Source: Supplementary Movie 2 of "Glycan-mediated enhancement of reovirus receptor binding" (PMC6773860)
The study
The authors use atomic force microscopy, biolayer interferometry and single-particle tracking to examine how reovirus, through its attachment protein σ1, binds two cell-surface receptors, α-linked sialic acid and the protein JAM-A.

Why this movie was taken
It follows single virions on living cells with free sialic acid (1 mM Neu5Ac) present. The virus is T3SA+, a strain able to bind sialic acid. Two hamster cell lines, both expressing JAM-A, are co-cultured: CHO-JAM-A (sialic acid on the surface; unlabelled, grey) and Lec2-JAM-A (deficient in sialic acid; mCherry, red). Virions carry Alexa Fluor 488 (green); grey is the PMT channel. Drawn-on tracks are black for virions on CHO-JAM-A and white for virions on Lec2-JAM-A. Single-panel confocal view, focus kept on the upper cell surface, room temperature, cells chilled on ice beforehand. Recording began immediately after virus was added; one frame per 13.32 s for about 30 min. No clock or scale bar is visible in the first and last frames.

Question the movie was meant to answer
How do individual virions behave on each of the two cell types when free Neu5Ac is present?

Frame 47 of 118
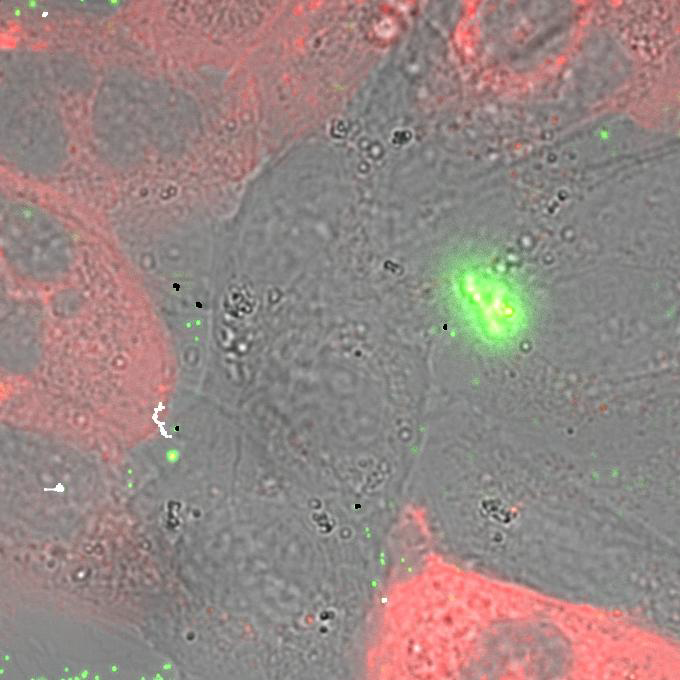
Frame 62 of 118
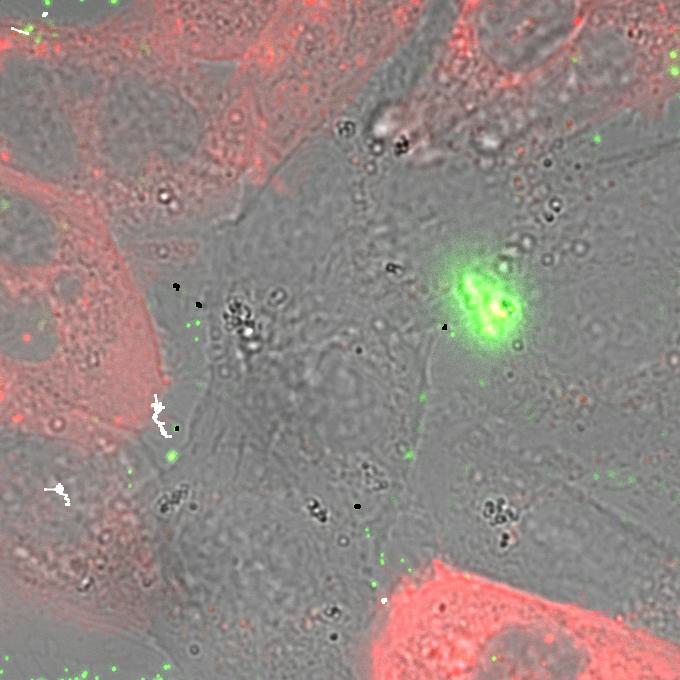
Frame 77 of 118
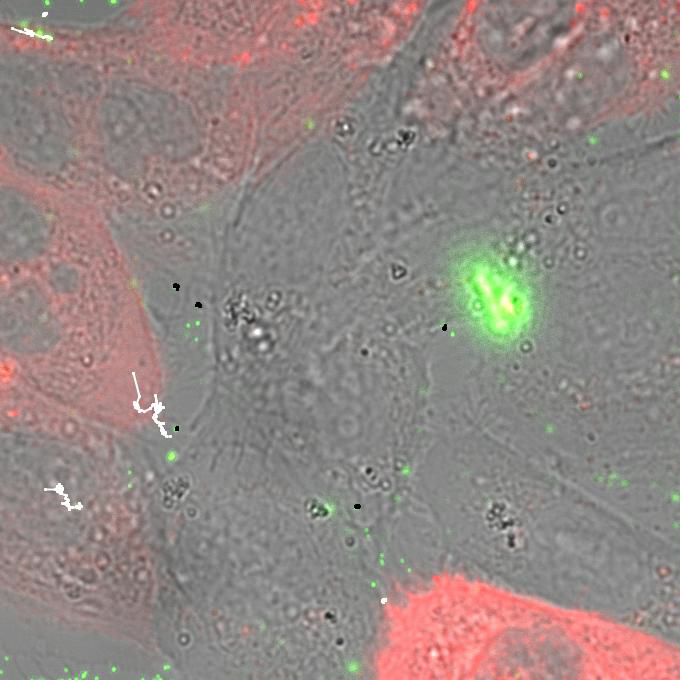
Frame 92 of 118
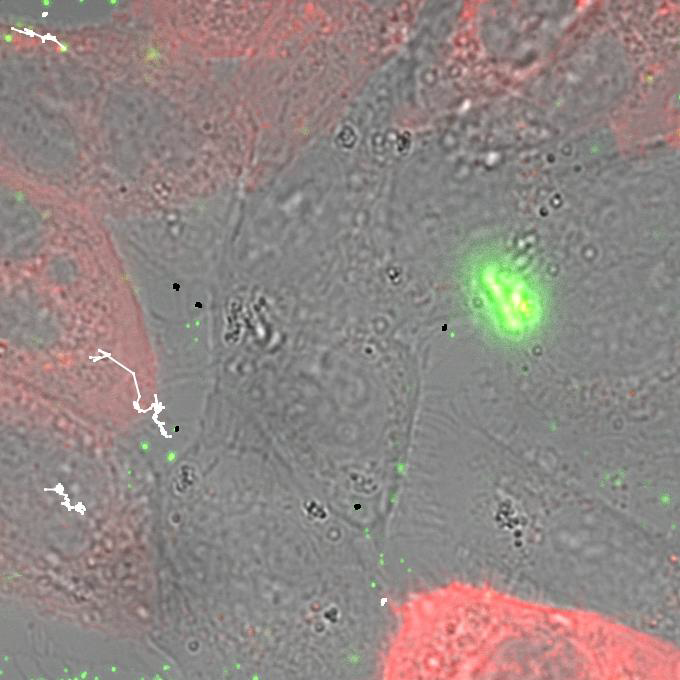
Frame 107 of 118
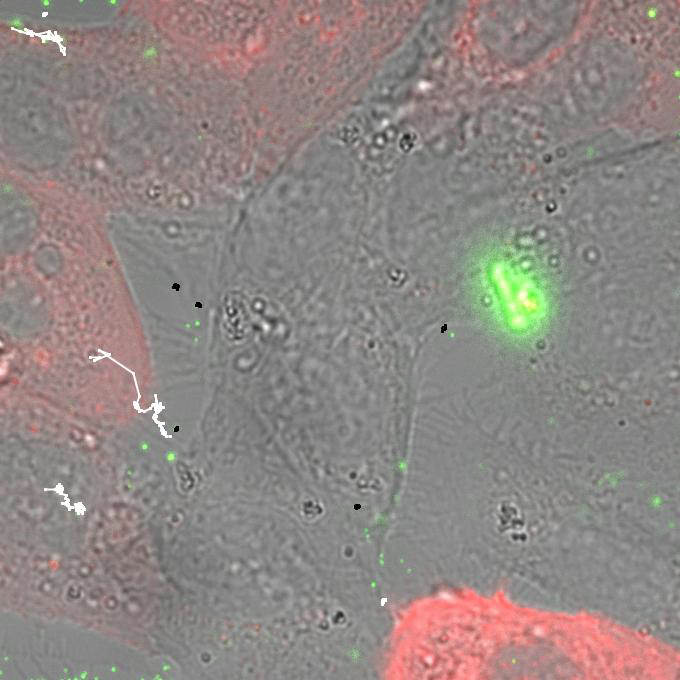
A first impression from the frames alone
Virions stay fixed while the Lec2 margin withdraws past them. Seen: both marked virions keep their positions while the mCherry-filled edge recedes and leaves them on smooth surface. A virion held only by JAM-A in a retracting membrane should be carried along or released. Inference: these virions are held by glass or matrix, a retraction fibre, or an overlapping CHO lamella. If substrate, they do not report σ1 binding to either cell type and should not count as cell-bound.

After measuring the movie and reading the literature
Two virions stay put as cell edge withdraws
At one cell, two motionless virus particles that began inside the cell's fluorescent outline were left outside it when the edge pulled back, which suggests, without proving, that something other than the moving cell held them.

Do virions scored as bound to Lec2-JAM-A cells stay behind when the cell edge retracts? I first re-ran the claim as a count, and it shrank. Of 19 fixed tracks found automatically in this movie, one began mostly inside the mCherry outline and finished outside it. White marker 3, which the automatic search cannot see because of its overlay, makes two. Both are at the lower-right Lec2 cell.

What is seen: the unmarked virion at (410,570) goes from fully surrounded by mCherry at frame 5 to none by frame 70 and remains visible in place. Marker 3 goes from full coverage to none while the edge moves about 45 px and the cell interior keeps its red. However, green around marker 3 fades at about the time the edge passes, so only the authors' clicks place a virion there later. A third virion that I had counted, (402,561), lay in a notch just outside the edge. It was briefly overrun by a faint lamella and did not shift visibly.

The first reader's left-margin example is not confirmed if it means the long white mark: that is a cumulative trail whose tip moves.

What is inferred: that the two virions were held by glass, matrix or fibres left behind. In favour, (410,570) is as still as virions in the smooth bottom strip and its surroundings become as quiet as that strip. Against, 17 of the 19 fixed virions were classed outside the Lec2 outline at start and end, several lie along a CHO border, and marker 3's surroundings keep CHO-like activity. A thin CHO lamella therefore remains a serious rival. The other three movies contain fixed virions but no full repeat; movie 4 has one partial case. Supplementary Fig. 9 shows mostly extended T3SA- tracks, which argues against indiscriminate sticking to the dish. The tests that would decide, a membrane dye with z-stacks and virus on cell-free dishes, cannot be run here.

The paper plots marker 3 as Lec2 trajectory 3 in Fig. 8e, over a pre-withdrawal frame; in the passages I read it does not mention the withdrawal or an exclusion rule. This is a caution about one plotted trajectory, not evidence against the main conclusion, which also rests on force microscopy and interferometry. Immobile glass-bound probes as a tracking artefact are known (PMC3458086); what is left is a possible instance with two virions.

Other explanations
Retraction fibres or membrane remnants with JAM-A (about 25%, inside the 70%): parallel striations in the vacated zones, protrusions forming and collapsing there; no mCherry left round (410,570), though thin fibres could be invisible.
Thin overlapping CHO-JAM-A lamella (about 22%): many fixed virions line a CHO border and 17 of 19 lie outside the Lec2 outline throughout; marker 3's late activity fits CHO. Against, for (410,570): low late activity.
Lec2 membrane persisting without mCherry (about 6%): a faint pink zone lingers to about frame 66; but a relief edge follows the red edge.
Edge-resolution effect (virion always just beyond the cell, red blur overlapping it; counted in the remainder): possible for (402,561) and (374,584), less so for (410,570), coverage 1.0 at frame 5, and marker 3.
Overlay error: true for the long left track; cannot explain unmarked virions. Bleaching: rejected, interior red 117 -> 103.

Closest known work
PMC3458086 (opened, passages) is nearest: probes stuck non-specifically to glass appear immobile and distort live-cell tracking, and cannot simply be dropped because real receptors can be immobile too. Left as new: two labelled reovirus particles at one retracting edge, a possible instance. Differs: Affibodies/EGFR, no retraction.
PMC13271742 (opened, passages): HPV binds matrix, then is recruited to cells; other virus, opposite direction.
PMC6773860: source, opened.
PMC8041799, PMC12510583: search abstracts only, not opened.

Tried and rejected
Long left white mark as a fixed virion: rejected. Four virions vacated or skirted by one cell, and an unmarked 'pair' inside the outline: withdrawn after the coverage test; only (410,570) passes, plus marker 3 with its caveat. Bleaching: rejected. Repeated frames: none. Jitter in micrometres against Fig. 8f: dropped, the 8d and 8e scale bars look inconsistent. Black tracks on glass: left open. A tracking script failed and was rerun.

